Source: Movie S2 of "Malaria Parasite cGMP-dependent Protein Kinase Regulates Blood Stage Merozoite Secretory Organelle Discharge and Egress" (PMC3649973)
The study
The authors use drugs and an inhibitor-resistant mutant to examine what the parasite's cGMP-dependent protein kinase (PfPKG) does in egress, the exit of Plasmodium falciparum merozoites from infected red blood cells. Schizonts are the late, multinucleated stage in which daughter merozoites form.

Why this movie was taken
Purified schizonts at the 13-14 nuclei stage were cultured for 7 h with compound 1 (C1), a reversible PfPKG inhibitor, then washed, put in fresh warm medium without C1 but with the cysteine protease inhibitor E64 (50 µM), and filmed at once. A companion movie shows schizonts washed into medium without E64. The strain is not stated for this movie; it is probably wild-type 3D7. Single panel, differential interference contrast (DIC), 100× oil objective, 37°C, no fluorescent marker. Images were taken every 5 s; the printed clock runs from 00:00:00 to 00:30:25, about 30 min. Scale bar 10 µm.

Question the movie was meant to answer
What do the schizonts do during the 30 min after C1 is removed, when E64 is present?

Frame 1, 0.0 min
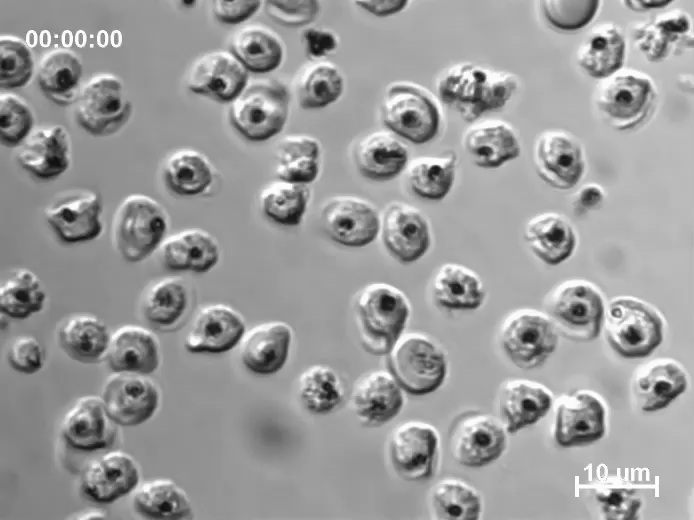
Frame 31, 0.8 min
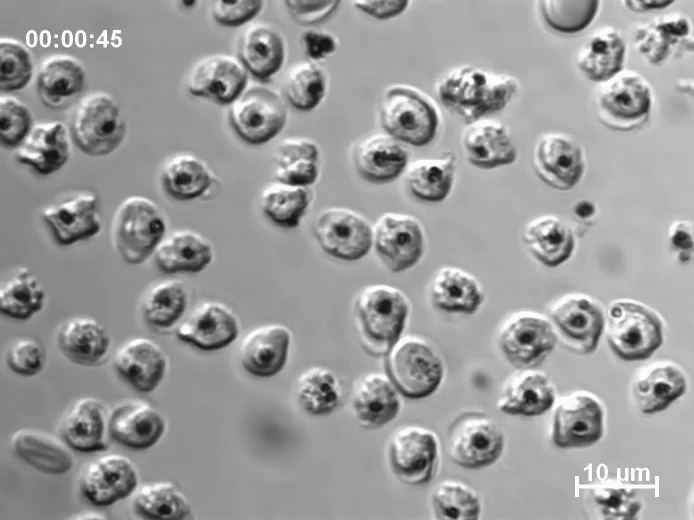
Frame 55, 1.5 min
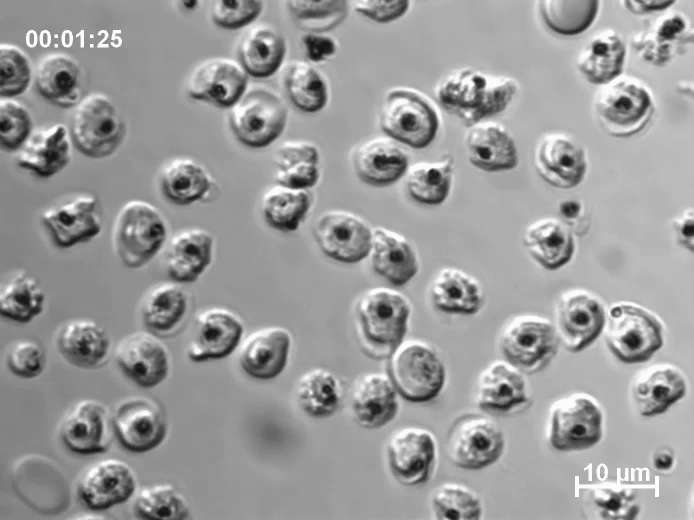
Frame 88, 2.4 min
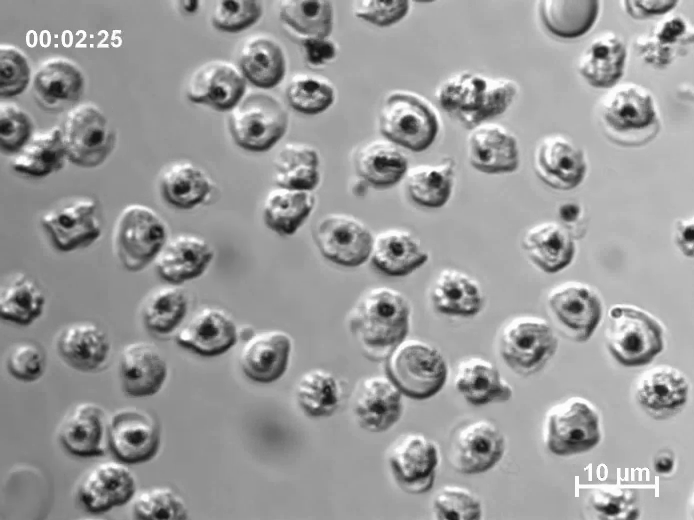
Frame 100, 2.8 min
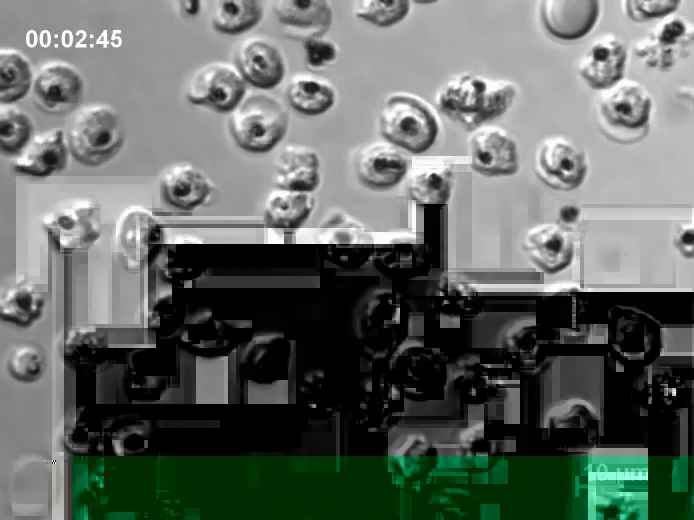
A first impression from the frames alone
Only one clear conversion among dozens of schizonts, although E64 is expected mainly to block the last opening. Seen: one schizont changes into a distinct merozoite cluster at about 23:19 to 24:06. The rest show no equally clear collapse in 30 min. The earlier notes record many scattering by 16:30 in the companion movie without E64. If E64 acted only on host membrane opening, many enclosed clusters would be expected. Possible readings: E64 also delays vacuole rupture (cited in the notes), some vacuoles break without obvious DIC change, or this field is less mature or slower to recover from C1. The movie cannot choose between them.

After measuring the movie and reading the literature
Many schizonts convert, not just one
In this one field with the protease inhibitor E64 present, 17 of 34 scorable malaria schizonts (12 by the stricter of two counts) looked like clumps of visible daughter parasites at 25 minutes, against 0 of 40 at the start, so the idea that only one converts is wrong.

What cannot be tested comes first. The movie has no membrane marker, no parallel sample without E64 from a shown common batch, and one field. Cause and membrane identity therefore stay open; what can be tested is the count.

The reader's cell is real. Near 23.3-24.4 min a smooth parasite in a swollen host cell breaks up into a loose bunch of beads, with the largest texture change in the field. It is not alone. A cell at the right edge rounds up and fills with beads at 2.0-2.7 min, with a faint host outline still round it. Others bead more slowly.

I cut out the detectable cells, shuffled them and scored them unlabelled. Clear clusters were 0 of 40 at the start and 17 of 34 at 25 min. A second, transposed set gave 0/32, 5/35, 9/32 and 13/33 at 0.6, 7, 15 and 22 min. Of 31 cells matched between the two late scorings 27 agreed, and 12 were clusters in both. Untreated Movie S3 showed no rise.

Some measurements were weak or negative. Bright-spot counts did not change. Texture rose significantly only by 22-25 min, and crept up insignificantly in S3. I had already seen the movie before scoring. I therefore claim at least 12 converted cells in this field, not a precise rate.

So the enclosed clusters the reader expected are present. The event is confirmed, 'only one' is wrong, and the inference built on scarcity fails. Movie S1, without E64, fills with free merozoites; here free bodies hardly increase. The expected late block explains this. That beading marks vacuole rupture is an inference.

E64 may still slow the process: 17 of 34 were not clear clusters at 25 min, while the paper reports 85% egress without E64. This movie cannot decide, since S1 began further on. PMC5500368 did that experiment with a related inhibitor and concluded that E64 delays, but does not prevent, vacuole rupture. The selective block (PMC8167364) and enclosed clusters (PMC5612957) are also in print.

The source paper calls Movie S2 'no egress', shows fast SUB1 substrate processing in E64 (Fig 2D) and E64-trapped clusters in a retained host membrane (Fig S3). It does not count conversions in the movie. Only that count is added; the biology is known.

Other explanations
1. E64 delays vacuole rupture. For: reported in PMC5500368; 17/34 not clearly converted at 25 min, while the paper gives 85±6% egress within 30 min without E64. Against: different endpoints, one field each, and S1 started further on. The needed split-batch test cannot be run. 50%.
2. Less mature or slower field. For: S1 at t0 had 5/34 clusters against 0/40 here, texture 18.8 vs 16.7, p=0.01; tracks 9, 25 and 32 look young and do not visibly change. 60% as a contributor.
3. Vacuole breaks without obvious DIC change. For: half remain unclear while the blot shows bulk SUB1 processing. Against: substrate processing can come first. 30% for a sizeable minority.
4. Scoring bias or imaging artefact. For: blinding incomplete; texture in S3 also rose slightly, n.s.. Against: steady focus over scored frames, 27/31 and 29/29 agreement, unchanged neighbours. 5% that it explains most clusters.
5. Track 28 differs because its host membrane opened and merozoites stayed stuck. A faint arc persists at right after 24 min; undecided. 25%.

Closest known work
Nearest: PMC5500368 (opened), SERA5 paper. Same: schizonts washed out of a PKG inhibitor into E64, filmed in DIC; conversion spread over tens of minutes (control phalloidin entry, coincident with vacuole rupture, mean 27.2, SD 7.6 min); merozoites become visible inside the cell. It states that E64 does not prevent vacuole rupture but delays it. Differs: C2 not C1, modified line, poration marker, parallel samples without E64. Left as new here: only a count in an older movie.
PMC8167364 (opened): E64-d blocks host membrane rupture, allows vacuole rupture.
PMC5612957 (opened): E-64-induced merozoite clusters inside perforated red cells.
PMC3564835, PMC13183284 (opened): no match for E64 or E-64.
PMC3117855 (abstract only): E64d prevents rupture, alters schizont morphology.

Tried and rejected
Bright-spot count: no discrimination (8 vs 8). Large-body area as an egress curve: fails in S1 because released merozoites merge into the mask. Texture half-times: jumpy, centroid-dependent, unused. Texture rise >2.5 as a conversion count: rejected, it includes cells that look unchanged and S3 texture drifts up slightly. S1 scatter against S2 beading as a test of E64 delay: different endpoints and starting maturity, rejected. Crops at 30.3 min in a check mis-centred, unused.

